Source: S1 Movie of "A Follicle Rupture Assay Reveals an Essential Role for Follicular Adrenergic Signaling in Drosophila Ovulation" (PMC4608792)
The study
The authors isolate mature (stage-14) egg chambers from Drosophila ovaries, culture them away from the oviduct and ovarian muscle sheath, and test what octopamine, the insect counterpart of norepinephrine, does to them. Each mature follicle is an oocyte surrounded by one layer of epithelial follicle cells, with the dorsal appendage at its anterior tip.

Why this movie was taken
It records follicles in 20 μM octopamine over time. They were kept in this medium for 20 min at 29°C, then filmed on a slide at room temperature with a fluorescence stereoscope. There is one greyscale panel with about 20 follicles. Bright signal is a fluorescent protein in the follicle cells (probably R47A04-Gal4 driving UAS-RFP; not stated for this movie); the oocyte is not labelled. The printed clock runs from 20.00 to 39.95 min, about 3 s per frame, although the methods give 0.2 frames per second (5 s), so the clock may be off. No scale bar.

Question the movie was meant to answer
Does the follicle-cell layer around each oocyte change during octopamine exposure, and if so where, when and how fast?

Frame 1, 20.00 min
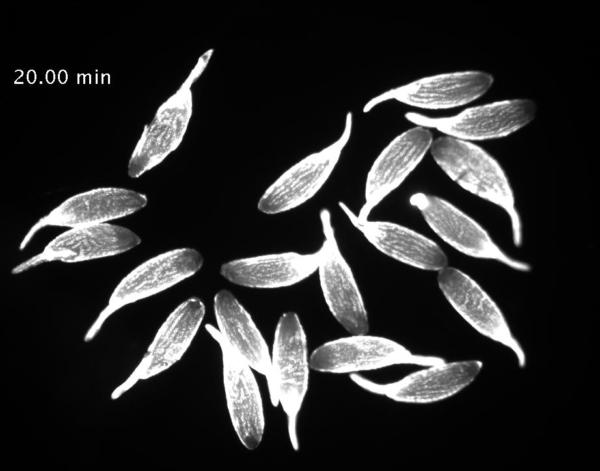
Each mature follicle is a finished oocyte, ready for laying, wrapped in a single layer of somatic follicle cells that also surrounds the dorsal appendage at the anterior end. To be ovulated, the oocyte must shed this layer and move into the oviduct. Work on fly ovulation indicates that octopamine from nerves acts through the receptor Oamb on follicle cells, raising their calcium and activating the matrix metalloproteinase Mmp2 in posterior cells, which breaks the layer down there (PMC6065002). With nerves and muscle sheath removed, the experiment asks whether octopamine acting on the follicle alone can open the layer.

After 20 min in the hormone, nearly all the follicles still appear enclosed: the fluorescent follicle cells cover the egg from the appendage to the opposite, posterior end, with lengthwise streaks probably following ridges or folds in the layer. The signal is dimmer at many posterior tips, which could mean thinner cover, weaker reporter expression or curvature out of focus; most of these tips are still outlined, so I would not call them breached. The possible exception is the follicle just beyond the posterior end of the creased one: its tip fades away without a bright outline, so its layer may already be opening, although it lies where the field is dim. One follicle carries a compact bright knob at its posterior tip, perhaps bunched follicle cells, and a few have creased or ragged layers, possibly from dissection. No large part of any oocyte is bare.

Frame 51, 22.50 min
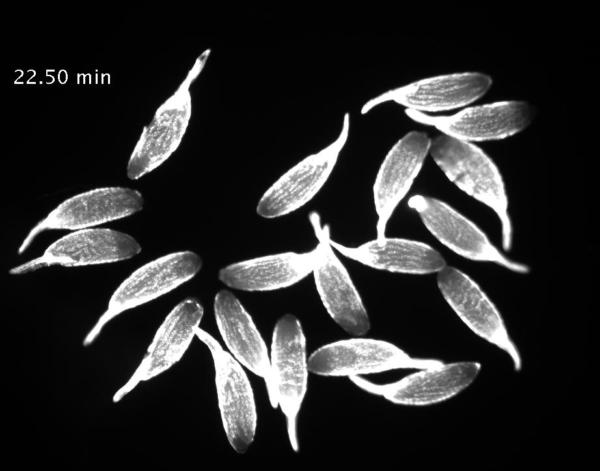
The follicle-cell layers mostly hold through these 2.5 min, but the posterior tips of two are probably starting to give way. In one lower-group follicle the bright outline that closed the posterior tip at 20.00 min dims, leaving a faint dome there by 22.50 min. In the follicle just beyond the creased one, a similar faint cap shows past the end of its cover. Both caps are only a small fraction of the egg length, and a slight roll could contribute. Loss of cover at the posterior pole is where Mmp2 would be expected to act, but this reporter marks the cells, not calcium or protease activity.

Several whole follicles also shift. One in the central group pivots about its posterior end, mostly after 21.65 min, and another in the lower group swings its appendage aside earlier. Both keep their length and outline, as expected of free bodies carried by fluid or nudged by neighbours. With the muscle sheath gone, I would not read this as contraction, although small shape changes at contact points could contribute.

The other dim posterior ends stay outlined, and the bright posterior knob persists unchanged. No layer yet draws back along the egg, so any breach is small and slow.

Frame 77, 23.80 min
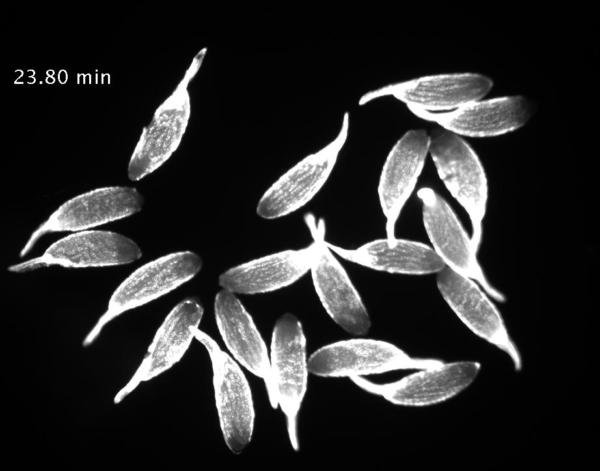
The follicle-cell layers open slightly at more posterior ends, while none yet draws back along its egg. In the lower-group follicle the faint dome at the tip becomes clearer and the bright cover beside it now ends abruptly, so the tip is probably bare. The follicle beyond the creased one keeps a small dim cap. At the creased follicle's posterior end a smooth, dim dome starts to show past its ragged cover by about 23.45 min. These caps appear and grow over a minute or more rather than tearing open, as expected if the posterior cells are lost gradually; roll or tilt could still exaggerate the creased one.

The largest motion is that two neighbouring follicles swing together. The creased follicle and the one with the posterior knob each turn about their posterior end until their anterior ends meet, mostly before about 23.15 min, then slow to a creep. Both stay about the same length, so they are probably being carried by fluid or pushed by contact rather than contracting. The creased follicle also looks slimmer and its dents shift, which fits a roll about its long axis better than a shrinking layer.

The knob turns with its follicle and neither spreads nor uncovers more oocyte, so it is attached to the posterior tip, consistent with bunched follicle cells or tissue left from dissection.

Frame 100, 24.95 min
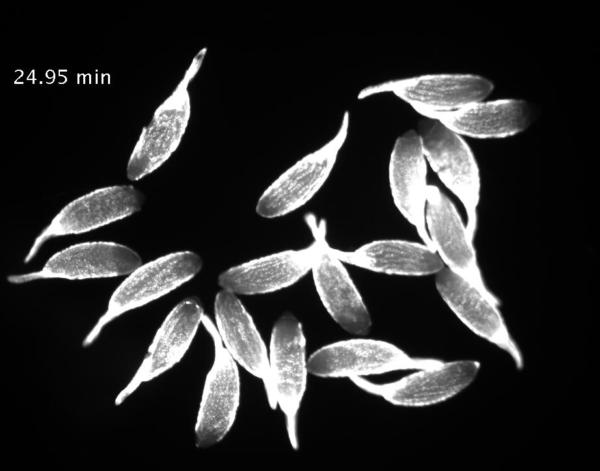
The follicle-cell layer is now breached at the posterior pole of several follicles at once. The creased follicle shows a smooth, dim dome of egg beyond its ragged cover, clear by about 24.45 min. The lower-group follicle and the one beyond the creased follicle keep their bare tips, and the follicle at the edge of the group gains a dim shoulder past its rim between about 23.80 and 24.55 min. Fainter lips or crescents of uncovered egg show in the central follicle, in the creased follicle's neighbour and in a second lower-group follicle. Each opening is small and the covers have hardly shortened, so this is loss of cells or matrix at the tip, as expected of local Mmp2 activity (not measured here), before any large retreat.

Intact follicles are again moving as whole bodies. One in the lower group swings its posterior end across while its appendage stays near its neighbour, mostly between 24.00 and 24.40 min, and on the opposite side of the group a touching pair separates. Their lengths barely change, so drift and contact remain likelier causes than contraction.

Beside the creased follicle, a neighbour sweeps its appendage against the follicle with the posterior knob. The knob now looks less distinct, but it abuts this bright neighbour, so I would not conclude that the cells there have spread or detached.

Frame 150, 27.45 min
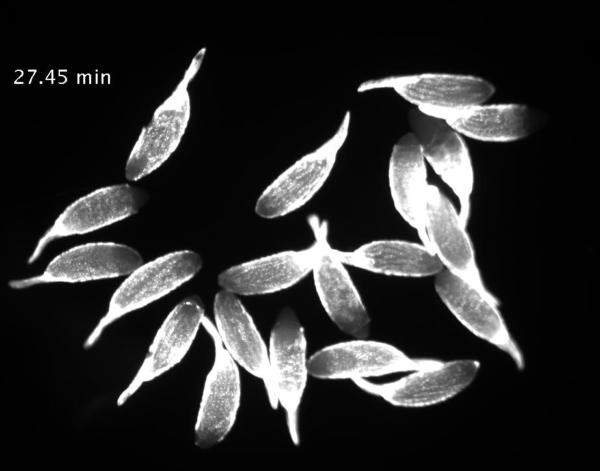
The follicle-cell layer of the creased follicle now moves from a small posterior breach to visible retreat. The dim dome beyond its bright cover keeps growing from about 24.95 to 27.45 min, while the ragged edge of the layer draws toward the appendage and the remaining cover brightens. The unlabelled oocyte, in its eggshell, is probably pushing out as follicle cells bunch up anteriorly; the dome's faint glow could be scattered light or eggshell autofluorescence.

The other breached follicles advance much more slowly. The adjacent follicle's dim cap deepens behind a sharper edge, and the lower-group follicle's cap lengthens as its appendage shifts slightly toward it. The edge follicle, the one beyond the creased follicle, the central follicle and a second lower-group follicle all show egg past a distinct rim by 27.45 min, each by only a small fraction of its length. About seven layers are therefore open at the posterior tip, having opened within a few minutes of one another, but only one is retreating far. About 13 stay closed.

With nerves and muscle sheath absent, the force probably comes from the follicle cells, after posterior breakdown by Mmp2; neither is measured here.

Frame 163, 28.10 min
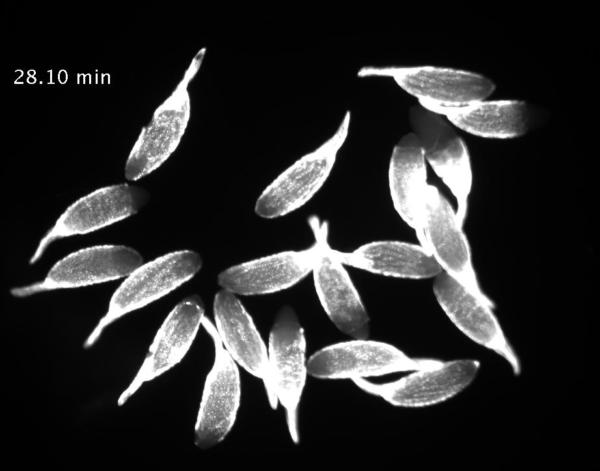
The creased follicle keeps shedding its layer: the ragged edge of the follicle-cell cover moves farther toward the appendage and more unlabelled oocyte shows behind it. The advance is gradual across the interval, without a sudden snap. The dome's far end barely moves while the cover shortens, so the layer is mainly sliding back over a nearly stationary egg. The retained cells stay intensely bright, consistent with the sheet piling up as it shortens. Its edge is uneven, with dimmer cover lingering along one flank, so release around the circumference is probably not uniform.

The adjacent follicle keeps its dim cap and sharp edge, with at most slight progress, and the lower-group follicle's cap lengthens only marginally. Most other layers stay closed. Opening and retreat therefore seem to take minutes per follicle. Steady sliding fits sustained follicle-cell contraction or elastic recoil after posterior matrix weakening; the reporter cannot separate these. The two follicles beyond the dome shift as whole bodies, perhaps nudged by it or drifting.

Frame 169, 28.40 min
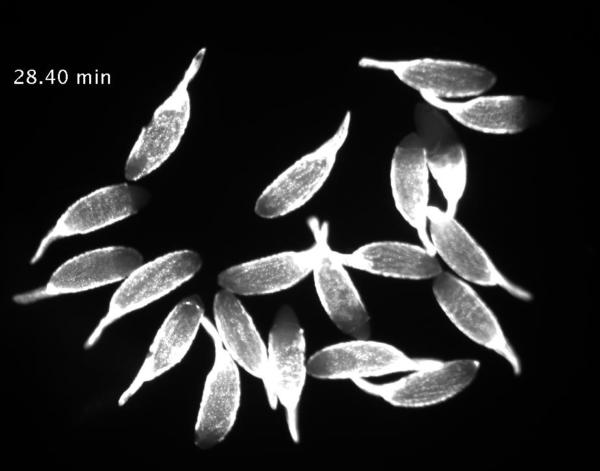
The follicle-cell layer of the creased follicle stays open but retreats only slightly over this short interval. Its uncovered egg is a little more exposed, and the ragged edge remains uneven. The follicle lying across this opening pair is displaced as a whole body, first shortly after 28.10 min and again just before 28.40 min, with a near pause between. Its layer stays closed and its length changes little, so slipping free of a contact fits better than contraction; the opening follicle could be pushing it, but drift is not excluded.

Once it moves off, the adjacent follicle's body loses its glare, so part of the brightness I attributed earlier to a piled-up sheet was light from overlap. The creased follicle's short anterior cover remains unusually bright, still consistent with compacted cells. The adjacent follicle's dim cap and sharp edge are essentially unchanged, so it has not yet entered comparable retreat. Other layers remain closed or barely altered.

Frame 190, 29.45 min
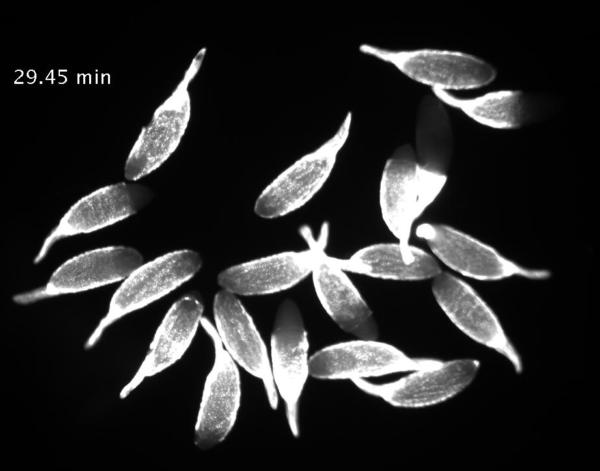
The creased follicle has now shed most of its follicle-cell layer. The bare egg shows a smooth, elongated outline, and the layer remains only as a bright cone around its anterior end. The egg's posterior end moves slightly forward while the cover shortens, so continued retreat is now pushing the egg out as well. The cover's ragged rim becomes straight and sharp, as expected if the cells around the circumference have evened out into a compact sleeve. This favours active squeezing by the cells, though elastic recoil remains possible.

The follicle beyond the bare egg, with only a small dim cap for several minutes, now starts to strip as well: its bright cover shortens and its bare posterior region lengthens behind a straighter edge. The lower-group follicle's cap lengthens too, and the edge and central follicles uncover somewhat more egg, while the adjacent follicle's cap changes only modestly. Follicles whose tips opened at similar times thus begin rapid retreat at different times in the same octopamine.

The follicle that lay across the pair swings free, showing a posterior knob, probably the one noted earlier. The knob is therefore still attached, not spread.

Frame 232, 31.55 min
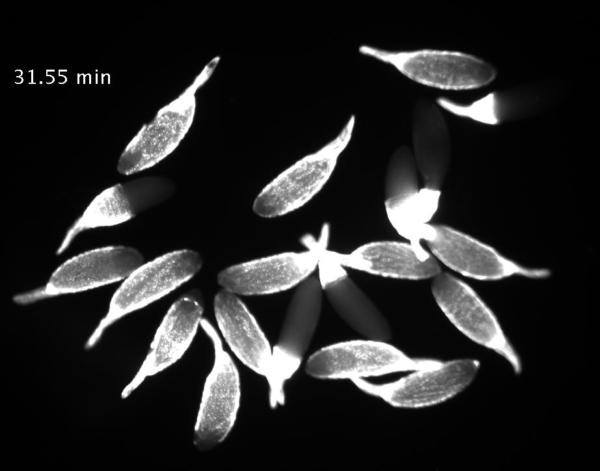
Stripping of the layer now spreads through the follicles whose posterior tips opened earlier: six of some 20 are releasing their eggs posteriorly, and a second lower-group follicle remains open only at its tip. The follicle beyond the first bare egg and the first lower-group follicle shorten their covers to bright anterior cones, mostly by about 30.50 min. The central follicle retreats mainly from about 29.90 to 31.25 min, reaching a similar cone in little more than a minute on the printed clock. The adjacent follicle, long stalled behind its dim cap, advances mostly after 30.50 min. The edge follicle lengthens its bare end steadily and is accelerating by 31.55 min. Small caps therefore persist for minutes before retreat in all of them, suggesting a slow opening step followed by quicker sliding.

In the lower-group and edge follicles, egg and appendage move posteriorly together while the cover shortens, as expected if an eggshell with attached appendages slips through its sleeve. This fits follicle-cell squeezing after posterior breakdown, although recoil is not excluded. Most layers stay closed, perhaps reflecting differences in maturity or Oamb signalling.

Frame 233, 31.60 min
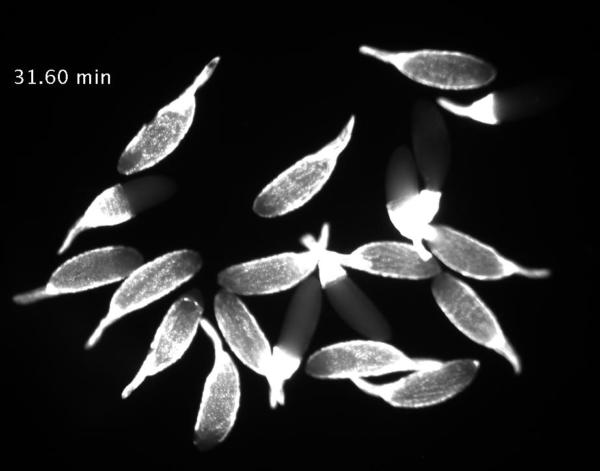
Almost nothing changes in this single 3 s step on the printed clock, and the same six follicles are being stripped, with the second lower-group follicle still open only at its tip. In the follicle at the edge of the group, midway through its retreat, slightly more egg is bare past a nearly fixed cover rim. This fits continued slow expulsion through the follicle-cell sleeve, but the shift is close to the frame-to-frame limit. The adjacent follicle's rim and appendage also shift slightly, which could be further retreat or a small movement of the whole follicle.

The follicles already reduced to anterior cones hold their rims steady, and the closed layers stay closed. Retreat is therefore not a snap that finishes within one frame, even in follicles actively stripping. That agrees with sliding over tens of seconds to minutes, and it does not separate sustained cell contraction from slowly dissipating recoil.

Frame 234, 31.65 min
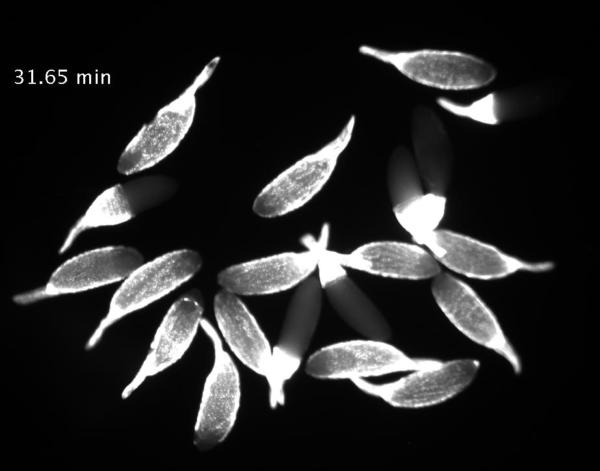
The two opened follicles lying side by side, the creased one and its neighbour, jump together in this single 3 s step, but neither sheds noticeably more of its follicle-cell layer. Their bright anterior cones shift and both eggs tilt, while the distance from cover rim to posterior egg tip hardly changes in either. The eggs therefore move with their sleeves, with no further sliding out of them. The exposed appendage end sweeps from one intact follicle onto the next, which turns and is displaced with its own layer still closed.

Such a fast, shared movement is probably a slip at a stuck contact, perhaps after the retreating sleeves, egg or appendages had built up pressure against these neighbours. A fluid current is less likely, since follicles elsewhere barely move, but a local disturbance is not excluded. The other open follicles hold their rims and the remaining layers stay closed, so this jump is not a new rupture.

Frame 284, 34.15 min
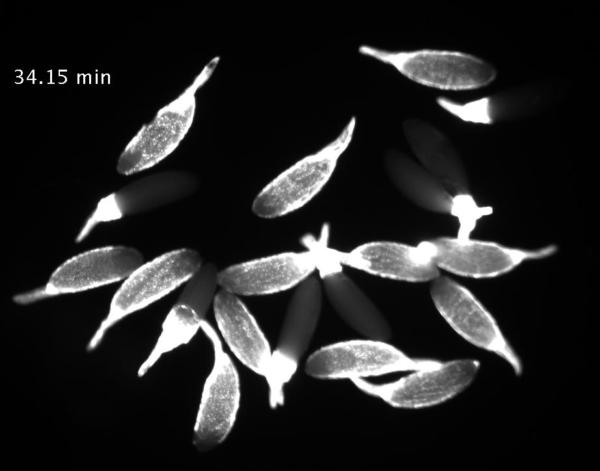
The second lower-group follicle, open only as a thin crescent at its posterior tip for minutes, now enters rapid retreat as the seventh to do so. Its dim dome is clearly larger by 33.30 min, and more than half of the egg is out by 34.15 min. Its cover rim stays nearly in place, perhaps held by the neighbour's appendage against it, while the egg and its own appendage travel posteriorly. The follicle cells are therefore expelling the egg as they shorten, as at the edge of the group.

That edge follicle shortens its cover mainly before about 32.50 min, then slows. The side-by-side pair also compacts its sleeves into small bright stubs, mostly by 32.90 min, while both eggs swing round. Retreat then nearly stops with cells still around the anterior ends, so shortening seems to reach a limit; full shedding may need more time or forces missing here. A bright knob lies at the intact neighbour's posterior end, probably the one noted before, with that layer still closed. The long delay between this follicle's small breach and its retreat shows that the second step, more than the first, sets when the egg comes out.

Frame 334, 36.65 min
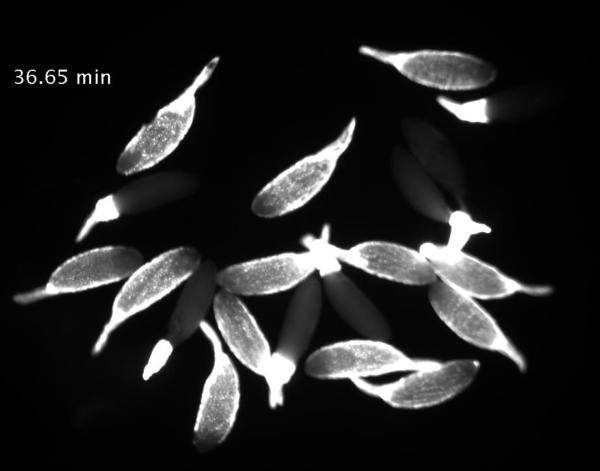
The seventh follicle to be stripped, in the lower group, now slides its layer almost completely off the egg. Its follicle-cell sleeve shortens to roughly half its length, mostly before about 35.40 min, then slows to a creep and ends as a compact bright plug at the egg's anterior tip. Its own appendage end moves little meanwhile, so the rim is now sliding over a nearly stationary egg. That layer gets farther than the broad cones on several other eggs, so those cones are not a fixed limit to shortening, as I suggested earlier; the brightening fits cells compacting under active contraction, with recoil still possible.

The creased follicle's stub also slips past its egg's anterior tip: by about 35.95 min a faint, thin strand, probably the base of a bared dorsal appendage, joins the two. The side-by-side pair otherwise shifts as a unit, and the intact follicle against its appendage swings its anterior end away, mainly between 34.55 and 35.80 min. The knob stays with that turning follicle, so it probably belongs there. Its layer remains closed.

No new layer begins to retreat: seven of about 20 follicles are open and stripped or nearly so, and the rest show no clear progress.

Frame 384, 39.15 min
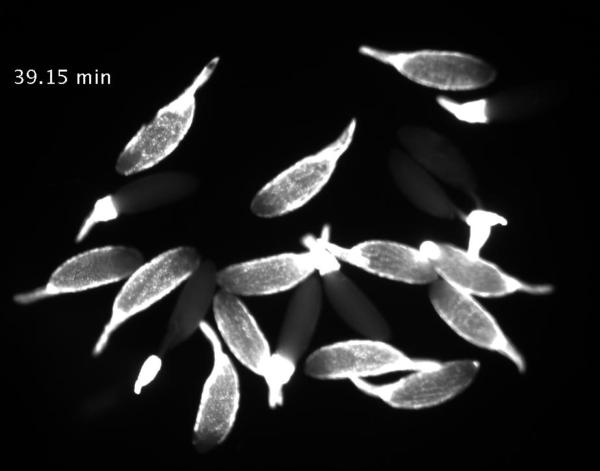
Three follicles are now shedding their follicle-cell layer beyond the egg body. In the seventh, in the lower group, the compact bright plug creeps off the egg's anterior tip until about 38.85 min, then shifts farther in a quick slide of about 0.3 min on the printed clock. The widening gap is crossed only by a faint, thin strand, probably the bared bases of the dorsal appendages. The egg hardly moves and the plug shortens only slightly, so the collapsed sleeve is mostly sliding along the appendages. Continued squeezing on a tapering surface could drive it outward, and the brief slide fits release of a sticking contact; residual recoil or drag remains possible. The layer has not yet fully detached.

The side-by-side pair does the same more gently: as it swings, its joined stubs draw away from both eggs, leaving a lengthening strand on the creased follicle's egg and a new one on its neighbour. The stubs' contact slides along the intact follicle toward that follicle's anterior end. The posterior knob stays behind, now distinct from the stubs, so it is separate from the shed layers.

No eighth follicle is stripped, and the other four cones nearly hold still. Even late in filming, most layers remain closed, and full removal lags well behind rupture.

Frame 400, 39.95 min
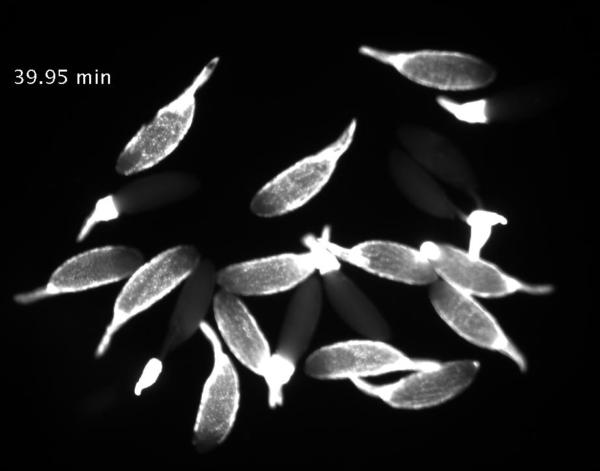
The seventh follicle to be stripped is still shedding its follicle-cell layer, but only at a creep. Its compact plug edges slightly farther from the egg's anterior tip along the faint strand, while the egg stays put and the plug keeps its length. The collapsed sleeve is probably still slipping along the bared appendages, but it remains attached when the movie ends. The closed neighbour's appendage shifts by a similar small amount, so slight local drift may contribute.

No other layer changes. The side-by-side pair's stubs stay joined to their bare eggs by thin strands, the other four opened follicles keep their cones, and about 13 of 20 stay closed, so the final state is seven ruptured follicles, none visibly free of its layer. One closed follicle in the lower group has a dim cap with a ragged edge that no longer grows, and may have stalled at the first step. Without nerves or muscle sheath, follicle cells can thus open posteriorly and retreat over minutes, with the retreat beginning at different times. Too little time is a likely reason that most stay closed, since about 76% of control follicles selected with R47A04 ruptured after 3 h in octopamine in other work (PMC6065002); immaturity or weaker signalling cannot be excluded. Without an untreated control in this movie, it cannot by itself show that octopamine caused the ruptures.

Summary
The mature follicle sheds its somatic follicle-cell layer so that the oocyte can be ovulated. In other work, octopamine acts through Oamb and calcium to activate Mmp2, which breaks down posterior follicle cells (PMC6065002). Here rupture has two steps. First, small bare caps appear at the posterior tip: faintly in two follicles by about 22.50 min, clearly in about four by 24.95 min, and in seven of 20 by 27.45 min. Second, each cover strips toward the anterior, at very different times: the creased follicle from about 25 to 29.45 min, five others mostly between 29 and 33 min, and a second lower-group follicle only after 33 min. In each, the layer shortens toward the anterior while the egg emerges posteriorly, and the remaining cells look brighter, consistent with compaction, although the signal is saturated there. Four sleeves end as anterior cones and three slip beyond the egg onto the appendages. Active contraction after breakdown is the likeliest force, with recoil possible. About 13 stay closed, and no layer visibly detaches.

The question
Yes, the layer changes: it opens at the posterior end and draws back toward the appendage. Comparing 20.00 with 24.95, 27.45, 31.55, 34.15 and 39.95 min shows this. Tips opened between about 22 and 27 min on the printed clock, one possibly earlier, and main retreat took roughly one to several minutes, with slower sliding afterwards. If frames are 5 s apart, as the methods, the authors' timing table and the companion calcium movie's clock suggest, true durations are about 1.7 times longer. There is no scale bar. The movie answers where and in what order well, but only partly answers octopamine's role: it has no untreated control, does not show the first 20 min, and reports neither calcium nor Mmp2 activity. In the companion movie, follicle-cell calcium rises within about 10 min of octopamine, and no layer visibly strips by 22 min.

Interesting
1. All seven ruptured follicles show a small cap before rapid retreat, for anywhere from a minute or so to more than five minutes. Opening and sliding may be separate steps, such as proteolysis then contraction. Fairly sure of the delay, unsure of its cause; tilt confuses the earliest caps. Adding an Mmp inhibitor or a myosin inhibitor at the cap stage, or cutting the layer by laser, could separate them.

2. Lengthwise streaks give way to a speckled texture in several follicles, including the closed central one, between 20.00 and 29.45 min, while the closed lower pair partly keeps them. Folds may smooth as layer-wide tension changes before any rupture. Low confidence, since focus or reporter distribution could contribute. Confocal imaging of membrane and actomyosin, with untreated controls, would test it.

3. Four sleeves stall as cones, while the lower-group plug and the side-by-side pair's stubs slide onto the appendages. Neighbour contact, contractility or residual adhesion could set the endpoint. Sure of the difference, unsure of the cause. Filming isolated follicles for longer, with matrix and myosin markers, would help.

